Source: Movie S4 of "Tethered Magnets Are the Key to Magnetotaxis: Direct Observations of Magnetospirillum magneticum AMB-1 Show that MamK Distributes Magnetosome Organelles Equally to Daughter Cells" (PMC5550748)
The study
The authors film living Magnetospirillum magneticum AMB-1 cells by highly inclined and laminated optical sheet (HILO) fluorescence microscopy. Magnetosomes are membrane-enclosed organelles that hold magnetite crystals. The authors test what MamK, an actin-like protein that forms filaments associated with magnetosomes, does to their position and behaviour through the cell cycle, comparing wild-type, mamK deletion and complemented cells.

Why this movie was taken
It is the representative long recording of the mamK deletion mutant. The cells express MamC-GFP (green), used as an indirect marker of mineral-containing magnetosomes, shown over a bright-field image (grey) of the cell bodies. Single panel with many cells, held between a poly-lysine-coated coverslip and a gellan gum pad in growth medium. Frames are stated to be 1 min apart; the clock at top left (hours:minutes) runs from 00:00 to 24:00. Many frames in the file may be repeats. Scale bar 15 µm.

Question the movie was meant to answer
In cells lacking MamK, where is the magnetosome signal within each cell, and does its position, size or brightness change over 24 h?

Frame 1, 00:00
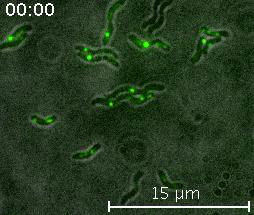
These are helical *Magnetospirillum* cells, which normally swim along geomagnetic field lines using magnetosomes: pockets of inner membrane, each housing a magnetite crystal. MamC sits in the magnetosome membrane, so MamC-GFP indirectly marks where mineral-containing organelles lie. In wild-type AMB-1, other work shows magnetosomes lined up along the cell's long axis beside MamK filaments, so their moments add into one compass needle that must be shared between daughters at division. These cells lack MamK, and the 24 h recording asks whether the organelles can hold position without that actin-like scaffold, through growth and division if these occur.

At the start, MamC-GFP does not form a long continuous line in most cells. Many cells concentrate it in one compact focus, near the middle in some and well off-centre in others, while the short cells carry uneven patches and several cells show little signal. Each bright focus is probably a group of magnetosomes too close together to resolve, though a local excess of MamC-GFP could look similar. Fainter signal along some cell bodies may be scattered magnetosomes or MamC elsewhere in the membrane or cytoplasm. Several long cells may be nearing division or lie end to end; a single frame cannot tell, nor show whether the foci move.

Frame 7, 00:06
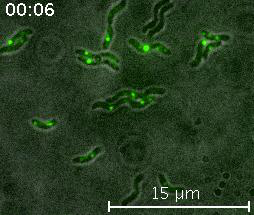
Over these six minutes the brightest magnetosome groups stay essentially where they were in their cells. The cells and foci shift together by about 0.4 µm, which is drift of the field, and the large focus near the middle of its cell and the off-centre foci in the paired cells keep their distances from the cell ends. Losing MamK therefore does not make these groups wander visibly within minutes. A large cluster probably moves slowly in crowded cytoplasm, perhaps also held by membrane attachments or magnetic attraction between crystals, none of which is tested here.

The weaker MamC-GFP signal is less steady: a second spot is now clearer in the upper cell of the cluster of touching cells, and patches in the short cells vary. Small groups may be moving, but changes in focus could do the same. No cell visibly divides, so how these organelles behave through growth and division remains open.

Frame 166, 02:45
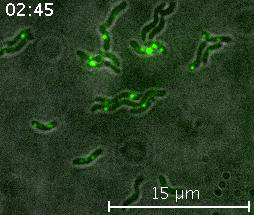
Without MamK, magnetosome groups that looked fixed over minutes do relocate over hours. In the cluster of touching cells at the edge of the field, the main MamC-GFP focus starts near one end of its cell, creeps about 0.7 µm by 01:42, lurches forward, then falls back about 0.8 µm by 01:54. It is not visible from 01:57 to 02:06, and a group gathers at the opposite pole, about 2 µm away, by 02:12. The crossing itself was not seen, so a run of one loosely held group is likely, but loosening and regathering is possible. The lurch backward suggests random motion, such as diffusion or jostling by the nucleoid, more than steady transport. The focus in the upper-left cells also shifts back and forth before ending near a pole.

Not every group moves: the short cells keep theirs near both ends, and foci in the central long cells mostly hold place, one fading and returning, probably through focus.

Between 02:36 and 02:45, one half of the cell with the largest focus swings sideways and comes to lie against the other, probably as daughters separate. The large cluster stays with one half while smaller foci appear in the other, suggesting unequal inheritance.

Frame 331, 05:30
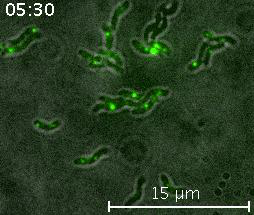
The mutant cells are growing and dividing, and the main magnetosome cluster tends to go whole to one daughter. In the central bundle, the upper long cell loses its alignment between about 03:33 and 03:45, when a short segment carrying the MamC-GFP focus kinks out of line, as expected when daughters come apart. The jointed cell above the left-hand cluster slips apart at its joint just before 04:00, within a few minutes; at 05:30 the lower daughter has the focus, near its new pole, and the upper only diffuse signal. Without MamK to spread magnetosomes along the cell, the septum probably has no chain to cut, so inheritance depends on where the clump happens to lie. In a relative, *M. gryphiswaldense*, cells whose MamK cannot turn over also pass most of the chain to one daughter (PMC5059902).

Some groups remain mobile. In the upper-left pair, the focus fades, then reappears right at the pole by 05:03. The group found at the pole earlier now sits about half a micrometre inside it, so the pole is not a permanent trap. The left-hand cluster's bright focus dims steadily from 03:15 and is weak by 05:30, through dispersal or defocus; another focus in the central bundle dims and recovers, favouring caution.

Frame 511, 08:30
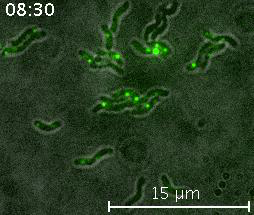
The cells go on growing while their magnetosome groups move independently of one another, so without MamK each clump seems to have its own degree of freedom. In the central bundle, the left-hand focus creeps about 0.9 µm toward its cell's outer pole by 06:45 and then stalls. The upper cell's focus sits still for two hours, then shifts roughly 0.8 µm between 07:30 and 07:40. That cell's outline slides and bends at the same moment, so much of this may be the body moving. A third focus stays put, as do the largest cluster and the near-pole focus in the right-hand group.

A new focus appears beside the third one at 08:12–08:15 and travels about 0.8 µm toward the upper cell's focus by 08:30. It may have split from its neighbour or come into focus, but its travel is real.

In the left-hand cluster, a bright focus appears in the outer cell at 07:00 and is lost by 07:30, and two sharp foci are present at 08:30. The 07:00 focus lies apart from the one that dimmed earlier, so it does not reveal that group's fate.

The long cell below the bundle lengthens by about 0.5 µm, yet its main signal stays in one half, so growth alone does not re-centre it.

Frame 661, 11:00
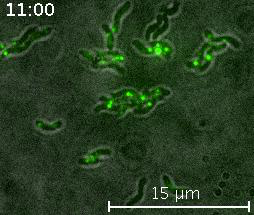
The magnetosome groups behave differently from cell to cell, and growth now adds rearrangement of the cells themselves. The long cell below the bundle narrows at its middle by 09:00, and between 09:30 and 09:36 its halves abruptly come to lie partly side by side, probably daughters separating and being pushed past each other. Just beforehand MamC-GFP spots lay along both halves, one of them at the junction; afterwards the brightest signal sits in the overlap, so its owner is unclear. This cell may not have given everything to one daughter.

The daughters of the jointed cell change roles. The upper one, which had only diffuse signal, shows a focus near its new pole from 09:36, while the lower one's focus fades and is gone by 11:00. Gathering of scattered magnetosomes, new synthesis or focus could explain the gain.

In the left-hand cluster, the outer focus runs inward about 1 µm between 09:03 and 09:12, most of it within three minutes, leaving a faint spot behind. Its neighbour shifts, fades and ends as two adjacent spots. The right-hand group gains a second bright focus by 10:09 without the near-pole focus fading, so movement into the focal plane or local gathering fits better than a split.

The largest cluster and its satellites keep their arrangement. The central bundle becomes more crowded.

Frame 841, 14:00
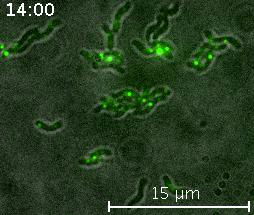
The upper-left pair shows that growth does not redistribute magnetosomes. One cell's free end advances by about 1.3 µm over three hours, through elongation or sliding, while the bright MamC-GFP groups stay at the opposite side of the pair and the extending end carries only weak signal. With no MamK, the groups probably have no track to spread them along a lengthening body.

The left-hand cluster is the most restless. Its signal flares at the inner end between about 11:27 and 11:51, lies in two main foci about 1 µm apart by 12:30, is gathered as one broad central focus at 13:00, and is several adjoining spots again by 13:30. Groups may gather and come apart within half an hour, but overlapping cells or defocus could contribute. In the central bundle, the left focus nears its outer pole by 12:30, then dims, while its upper neighbour hardly moves.

The largest cluster and the paired foci of the right-hand group also hold place, so mobility still differs among groups. The short isolated cell barely grows and keeps its off-centre focus.

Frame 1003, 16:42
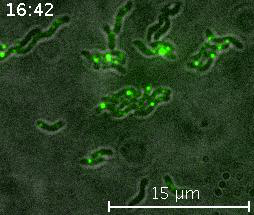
The magnetosome groups are still rearranging locally without forming a common line along the cells. In the central bundle, the left-hand MamC-GFP focus is weak and variable until 15:48, then is bright near its cell's outer pole by 16:15 and stays there. Its recovery argues that the earlier dimming was not permanent loss; regrouping or a return to focus could explain it. The restless middle focus, which lay beside the third focus at 14:00, runs outward about 0.7 µm in some six minutes, reaching the bundle's upper margin by 14:06, and then persists there with small excursions, while its upper-left neighbour barely moves. Such a short burst followed by hours of small movements again suggests a group that is confined but not anchored.

The left-hand cluster passes through adjoining and scattered spots before showing two main foci about 1.4 µm apart. Overlapping cells hide which of these belong together.

In the upper-left pair, the free end advances roughly another 0.8 µm with only weak signal, again without re-spacing the bright foci. The largest cluster remains compact and one of its satellites draws slightly closer to it. The right-hand group keeps its two lower foci as spots sharpen in its upper cells.

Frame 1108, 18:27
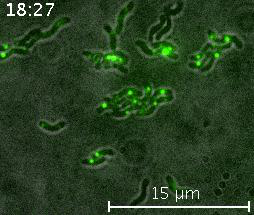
Division in the upper-left pair again appears to leave the magnetosome groups on one side. By 18:27 its long body is interrupted: one segment ends in its own pole beside a displaced neighbour. The bright MamC-GFP foci remain on the near side, while the far cell has only weak signal. The groups that failed to re-space during elongation have probably now been inherited unequally, though overlap hides the septum.

Not every cell is left without a focus. Below the central bundle, the upper of the two overlapping cells has a modest focus at 17:00 that is diffuse by 18:09 and bright at 18:27, beside its sister's steadier one. This supports the earlier suspicion that both received magnetosomes, and suggests that the upper sister's group loosens and regathers or leaves the focal plane. A focus also brightens in the bundle's right-end cell between 18:21 and 18:27, with the same two explanations.

In the left-hand cluster, the outer focus fades and the inner signal becomes a row of adjoining spots about 1.7 µm long. That could be transient alignment or overlapping cells. The largest group stays compact, and its nearer satellite now lies so close that the two can hardly be told apart, perhaps drawn together by magnetic attraction.

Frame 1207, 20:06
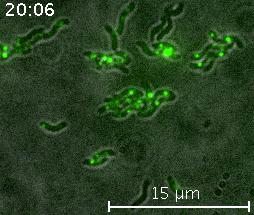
Without MamK, a magnetosome group can still make a quick run after about two hours of small movements. In the central bundle, the focus at the upper margin holds its outer position until 19:18, then moves steadily inward about 0.9 µm by 19:30 and is still inward at 20:06, while its left neighbour stays put. The single focus can be followed through the intermediate positions, so this is travel rather than one focus fading as another appears, and it fits a loosely held clump coming free.

The right-end focus becomes elongated, shows as several small spots by 19:33, and is one focus again at 20:06, slightly farther out. Groups may therefore loosen and regather. The left-hand cluster's row of spots condenses to a main focus by 19:00 and later scatters, so it was not a lasting chain.

The largest group brightens and broadens as its nearer satellite becomes one with it, which looks like merging, though two overlapping cells could align by chance; a small satellite is distinct from 19:00. In the upper-left pair, brief small spots, one near the free end, suggest that the far cell may carry a few magnetosomes after all, which softens my claim of unequal inheritance.

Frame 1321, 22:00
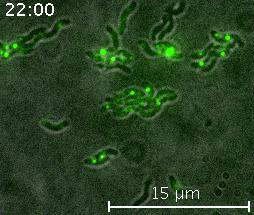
Without MamK, the magnetosome groups remain unanchored but confined, and their runs can reverse. In the central bundle, the upper-margin MamC-GFP focus reaches its innermost place and dims around 20:24, recovers, then moves to and fro and is back at the margin, about 1 µm outward, by 21:42. Its left neighbour stays put, so this is not drift. A bright focus is present in the bundle's left cell by 20:36, lies near the pole from 20:45 to 21:30, then fades. The right-end focus breaks into small spots and by 22:00 is diffuse, so its regathering was temporary. Loosening of weakly bound groups probably contributes, though focus changes could mimic fading.

In the left-hand cluster, the outer of two main foci shifts about 0.7 µm toward the upper edge as a dim cell body becomes distinct below. Cell sliding may carry this focus, and the exposed cell seems to hold little magnetosome signal.

In the upper-left pair, small adjoining spots seen at 20:45 gather into one focus by 21:15, which creeps about 0.6 µm away from the free end, while a small spot recurs near that end, strengthening the case that the far cell has some magnetosomes. The largest cluster stays compact.

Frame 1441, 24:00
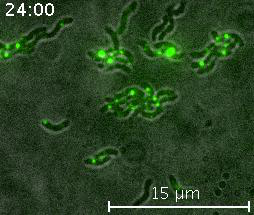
Even at the end of the day, magnetosome groups in these cells form and come apart without settling into a chain. In the central bundle, a MamC-GFP focus appears in the left half by 22:21, brightens, shifts about 0.4 µm toward the left pole by 23:00, is back by 23:21 and then fades. Several spots emerge in the right half from 23:12, and two neighbouring foci remain there. Local gathering of loosely bound organelles would explain this, although several spots appearing together could partly be a focus change. The two upper foci roughly hold place.

The left-hand cluster gains a lasting third focus from 23:00. Below the bundle, the upper sister's focus weakens at 23:39, returns at 23:48 and is a faint streak at 24:00 while its neighbour's persists, so it is either repeatedly loosening or moving through the focal plane.

The largest group has not dispersed in 24 h, and is now larger and brighter than at the start. Without MamK, then, magnetosomes still cluster and some groups stay put, but others relocate; MamK probably supplies reliable positioning rather than clustering itself.

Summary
Magnetosomes are membrane pockets holding magnetite, and cells must position them and share them at division. In wild-type AMB-1 other work describes a fragmented chain running from pole to pole that stays stationary through the cell cycle (PMC9512821). In these cells without MamK, MamC-GFP sat mostly in compact foci, probably unresolved magnetosome groups, from 00:00. The foci held still over the first six minutes but not over hours. One left its place after 01:54 and a group stood at its cell's opposite pole by 02:12, with the crossing out of view. Others could be followed as they moved: about 1 µm between 09:03 and 09:12 in the left-hand cluster, and, in the central bundle, outward at 14:00–14:06, inward at 19:18–19:30 and outward again by 21:42. Others barely moved. Bursts, pauses and reversals fit groups that are confined but not tethered.

Many cells grew. Apparent divisions at 02:36–02:45, 03:33–04:00 and about 18:27 left the brightest groups on one side, while the one at 09:30–09:36 probably gave magnetosomes to both daughters; some sisters or far cells later showed foci. Growth did not spread the groups out: the upper-left cell's free end extended while the bright foci stayed behind. Foci also broke up, regathered and faded, and brief rows of spots did not last. MamK therefore probably supplies reliable positioning, while clustering can occur without it. A second actin, MamK-like, can form filaments in a mamK mutant (PMC2818848) and might explain why some groups hold place. Crowding and focus limit tracking.

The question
Partly answered. The signal is mostly in one or a few foci per cell, near mid-cell, off-centre or polar, rather than a lasting line along the cell. Position changes in some cells: in the right-hand group the focus is near one end at 00:00, at the opposite pole by 02:12, and just inside it at 05:30. Other foci stay put. Size and brightness also vary. The left-hand cluster differs at 05:30, 14:00, 18:27 and 24:00, and the largest focus is bigger and brighter at 24:00 than at 00:00. Overlapping cells and focus make size and brightness less certain than position. In the study's wild-type movie many cells carry streaks along the body, and the signal pattern persists better: its correlation with itself is about 0.93 after 1 h and 0.84 after 3 h, against 0.87 and 0.76 here. Wild-type cells also contain foci and the two recordings differ in brightness and crowding, so this supports a role for MamK in holding position without proving it; no complemented cells were compared.

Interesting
1. The largest focus grows brighter without dispersing. Its measured signal rises by at least 40% between 00:30 and 24:00, an underestimate because its centre is saturated. Part of this follows the folding of the cell at 02:45, and part comes as a satellite draws in from about 0.9 µm and becomes one with it by about 19:30. Groups may merge, perhaps by magnetic attraction, or cells may be stacked. Good confidence in the brightening, moderate in the approach, low in the cause. Test with z-stacks, photobleaching recovery and correlative electron microscopy of crystals.

2. The daughters of the jointed cell exchange roles. The lower one has the clear focus at 05:30 but has lost it by 11:00; the upper one, with only diffuse signal at 05:30, shows a focus near its new pole from 09:36 to about 11:39. Both then carry mainly diffuse signal, apart from a brief spot. Scattered magnetosomes may gather and disperse, or groups may pass through the focal plane or bleach. So a daughter without a focus is not necessarily one without magnetosomes. Fairly sure of the change, unsure of the cause. Test with isolated cells, a membrane stain and three-dimensional tracking.

3. The upper pair of dark cells shows almost no MamC-GFP throughout, while neighbours are bright. They may express little reporter or have inherited few magnetosomes. The wild-type movie also contains dark cells that stay dark, so loss of MamK is not needed to explain them. Confident of the difference, not its origin. Test with a second constitutive reporter and electron microscopy, and by following lineages to see whether the dim state is inherited.

